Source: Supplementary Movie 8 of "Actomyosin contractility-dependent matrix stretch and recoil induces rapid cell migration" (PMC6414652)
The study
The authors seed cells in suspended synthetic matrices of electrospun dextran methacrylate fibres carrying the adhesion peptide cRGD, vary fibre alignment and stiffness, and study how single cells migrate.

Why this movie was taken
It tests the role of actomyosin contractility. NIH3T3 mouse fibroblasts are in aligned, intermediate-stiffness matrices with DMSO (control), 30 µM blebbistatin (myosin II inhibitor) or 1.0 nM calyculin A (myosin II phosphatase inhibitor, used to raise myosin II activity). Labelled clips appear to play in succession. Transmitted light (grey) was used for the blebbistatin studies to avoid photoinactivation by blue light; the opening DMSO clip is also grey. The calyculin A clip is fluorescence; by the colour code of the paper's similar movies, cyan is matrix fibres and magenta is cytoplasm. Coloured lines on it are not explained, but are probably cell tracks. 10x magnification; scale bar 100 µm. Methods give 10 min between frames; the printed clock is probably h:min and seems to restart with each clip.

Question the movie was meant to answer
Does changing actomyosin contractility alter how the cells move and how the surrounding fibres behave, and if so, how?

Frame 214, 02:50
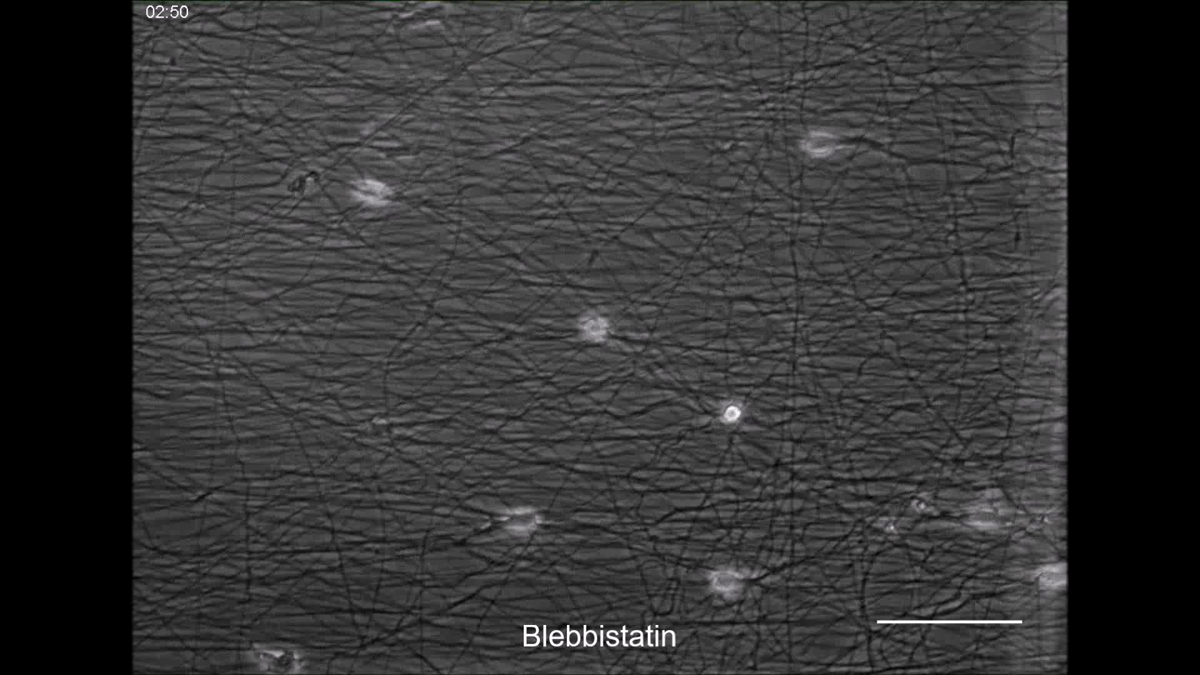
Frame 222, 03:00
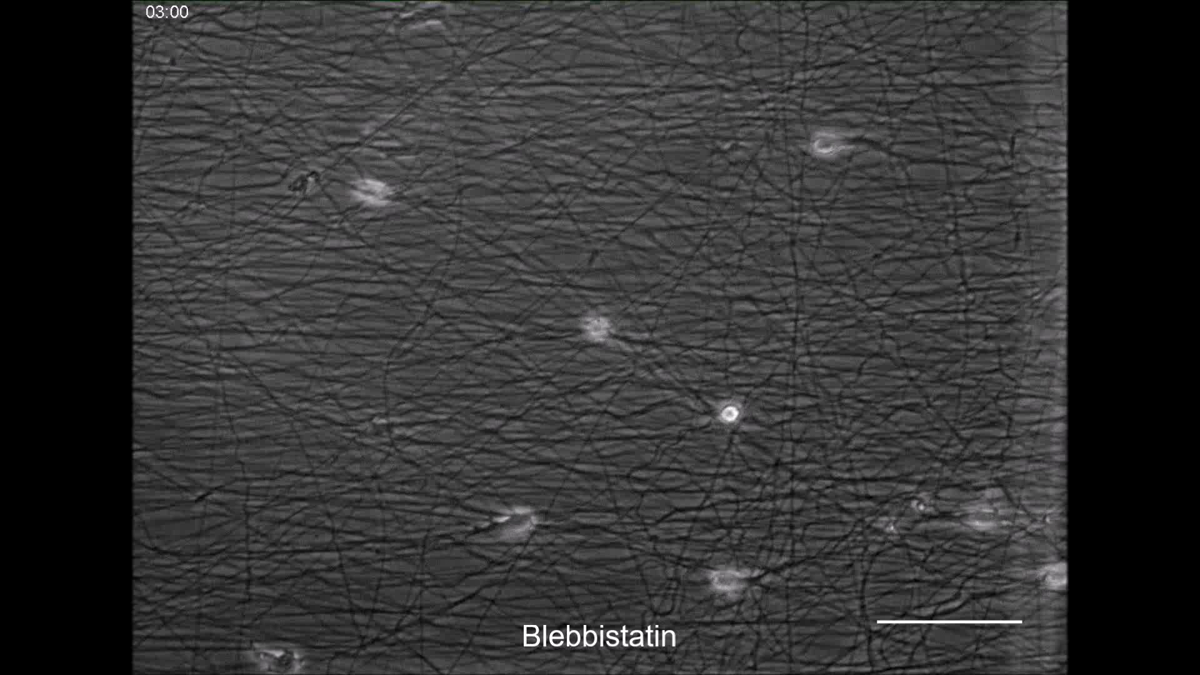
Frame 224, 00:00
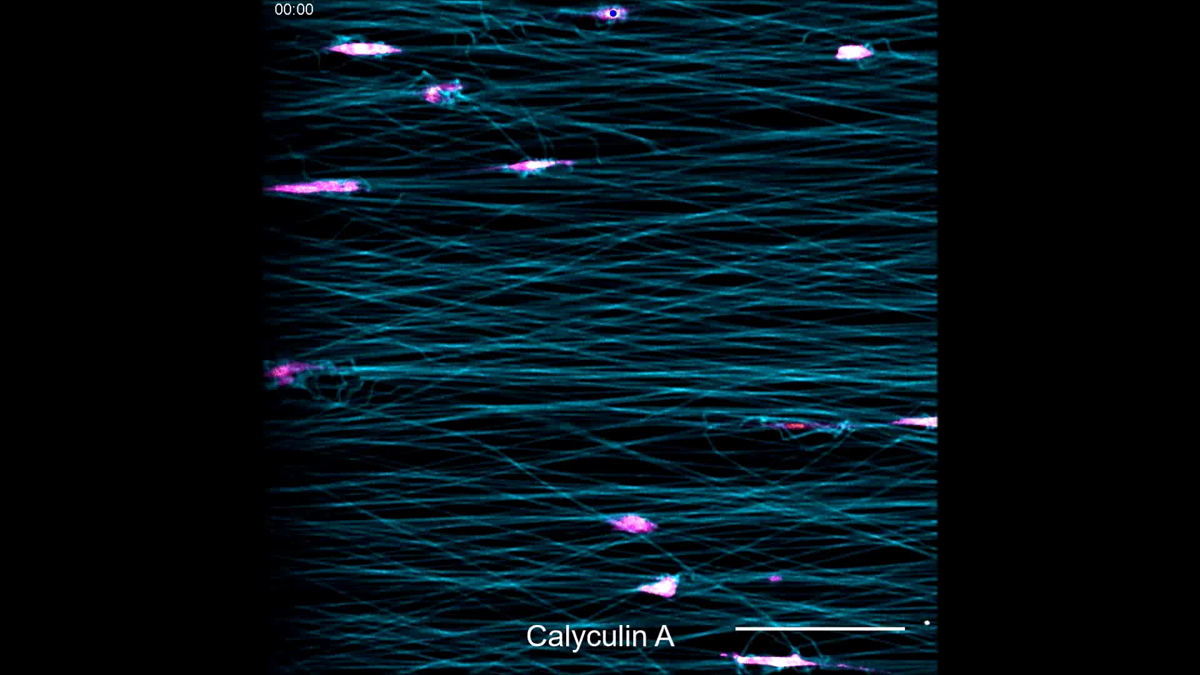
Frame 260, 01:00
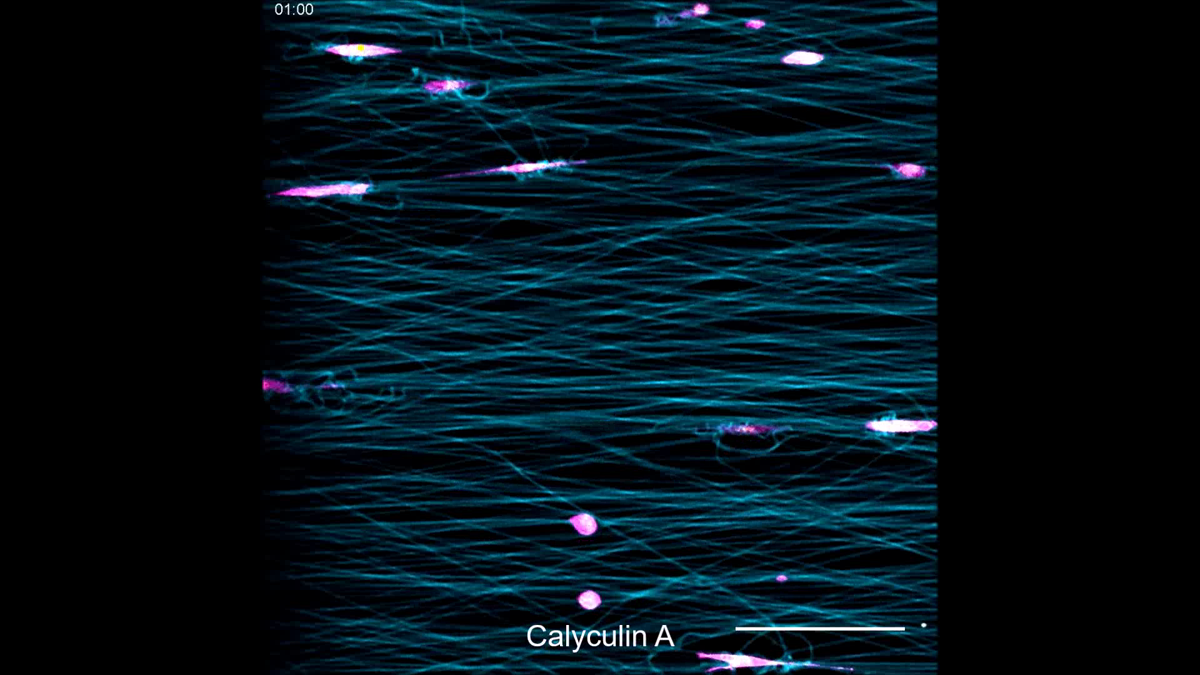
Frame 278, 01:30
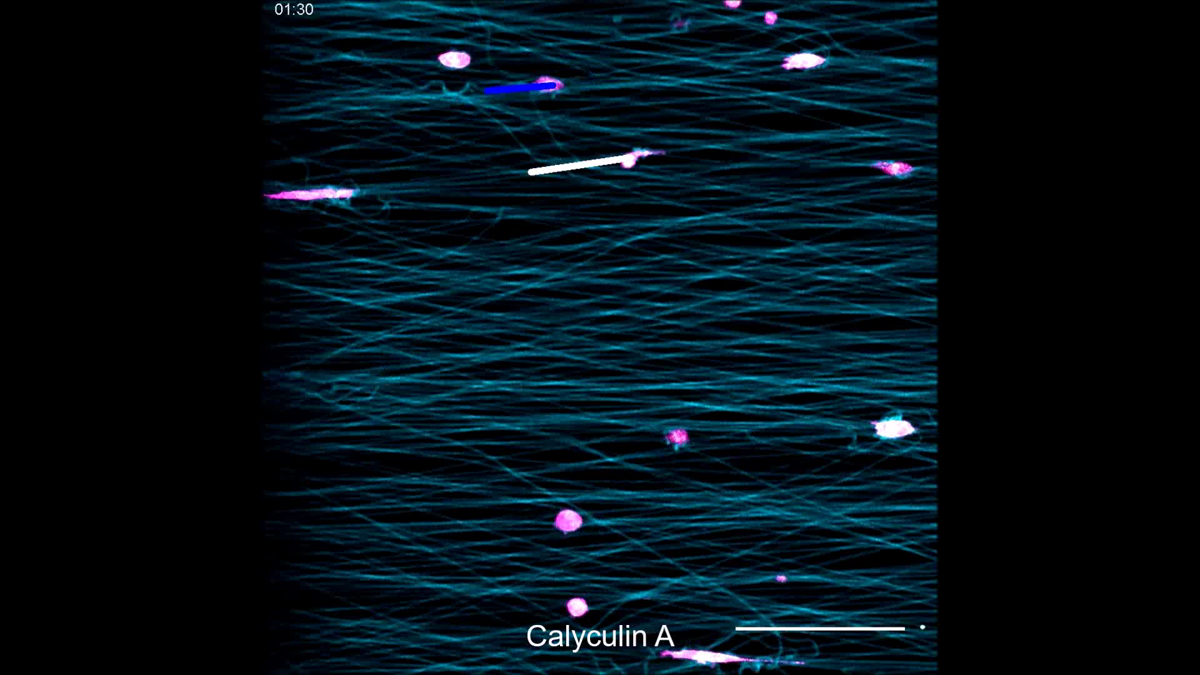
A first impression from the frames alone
A stranded cytoplasmic speck may act as a built-in gauge of fibre loading and recoil. Seen: by rough reading, the speck drifts a few micrometres toward the lower cell from 00:00 to 00:30. It then moves several micrometres away between 00:30 and 00:50, the interval in which that cell springs in the opposite direction, and afterward stays nearly still to 01:30. A bright dot near the scale bar does not make the same reversal, which argues against stage drift. Inference: the speck rides a fibre that is slowly pulled and then freed when the cell's trailing grip fails. It may be an older fragment left by a cell, but its origin is not seen.

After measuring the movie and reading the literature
Stray speck moves with a recoiling fibre
In one recording a small fluorescent speck on a fibre behind a contracting fibroblast is drawn a few micrometres toward the cell and then springs back about eight micrometres as the cell jumps the other way, moving in time with the fibre bundle it sits on.

What is missing comes first. No force was measured, no speck was followed where recoil is absent, the origin of the speck is off-camera, and failure of the cell's rear adhesion was not imaged. The 'gauge' claim therefore covers timing and approximate displacement only, in two specks.

In this assay a fibroblast draws fibres toward itself, then lets go and shoots forward while the fibres spring back. In 1 of 1 event examined here, a magenta speck behind a calyculin A-treated cell shows that cycle. Over ten real time points it moves 4.4 µm toward the cell by 00:30, 8.0 µm away by 00:50, then stays within about 1 µm. Some of the approach is common drift. After registration it is 2.3-3.0 µm, mostly in one interval, so 'slowly pulled' is weakly supported; recoil is 7.6-9.0 µm and robust. It coincides with the cell rounding and jumping the other way.

Does the speck follow its fibre? In timing, yes: 4 of 4 speck-free patches on the bundle match it (step r 0.957-0.978), against 0 of 279 patches above the bundle exceeding 0.95. In amplitude, not exactly: the nearest patches recoil 16.4 px and the speck 13.4 px, though it is nearer the cell. A patch on the cell's side did not track, and three distant patches reverse by a comparable size.

Movie 4 offers a check against beads embedded in fibres. One stray speck there follows the beads on either side (step r 0.995 and 0.953), but one gap shrinks by 6 px, and the match at release depends on which of two beads is chosen; the other bead was unmeasured. It is good support, not a calibration.

The source paper, the nearest one opened, already reports bead displacement during stretch and recoil, tethered remnants moving with recoil, and larger cell recoil distances under calyculin A. Both displays of the calyculin experiment were opened. What is left is that incidental debris moves the same way, which I did not find stated there or in the searches.

The neighbouring upper cell also jumps at 00:20-00:30 and may contribute. The next test is to track many specks beside embedded beads at shorter intervals, including stiff or blebbistatin-treated matrices. Verdict: a real observation whose fibre-riding part is supported, whose cause and origin are untested, and which is a minor instance of the paper's own finding.

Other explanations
1. Stage or sample drift: explains about 40% of the slow approach. Against it for the reversal: dot and field do not reverse, and it survives four registrations. 0.02 for the reversal.
2. A fragment moving independently or partly slipping. For: amplitude 18% below the nearest bundle patches, gap changes in Movie 4. Against: shared timing. Purely independent 0.03; some slip 0.3.
3. A thin tether to the cell drives it. For: a sub-resolution thread cannot be excluded. Against: no magenta link is seen and the speck moves opposite to the cell. 0.05.
4. The neighbouring upper cell drives the motion. For: it jumps between 00:20 and 00:30, and nearby upper fibres also shift. Against: the speck is still moving toward the cells in that interval. 0.1 as main cause.
5. Origin only: dye aggregate or small dead cell instead of a cell remnant; 0.4.

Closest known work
PMC6414652 (opened; source paper) is nearest. Same: fibre loading and recoil read from fibre-bound markers, and cell remnants carried by recoiling matrix. Differs: markers were embedded beads or remnants of the rupture being watched. Left as new: only that an incidental, pre-existing speck does the same, in 2 specks.
PMC12557527 (opened at passages): single-fibre forces from designed fibre arrays; no debris marker in the passages read.
PMC3316584 (abstract only): embedded beads for 3D traction and strain energy.
PMC4909212 (abstract only): label-free reflectance tracking of collagen deformation.
PMC9786993, PMC5674152 (abstracts only): migrasomes left by migrating cells; relevant to origin only.

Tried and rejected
Phase correlation of large regions was unreliable because cells and fibres deform the field. The template left of the speck (x 745) did not follow the motion; parallel featureless fibres are the likely reason, but this patch on the cell's side is a failed test and not support. Patches containing the speck were set aside because it is slightly brighter in the green channel. A first look at Movie 4 suggested slip past a bead pair; magnified tracking removed most of it but left a 6 px change in one gap. Movie 4 beads were chosen by hand from detections. Searches for debris or migrasomes as displacement markers found nothing specific, which is not proof of absence.

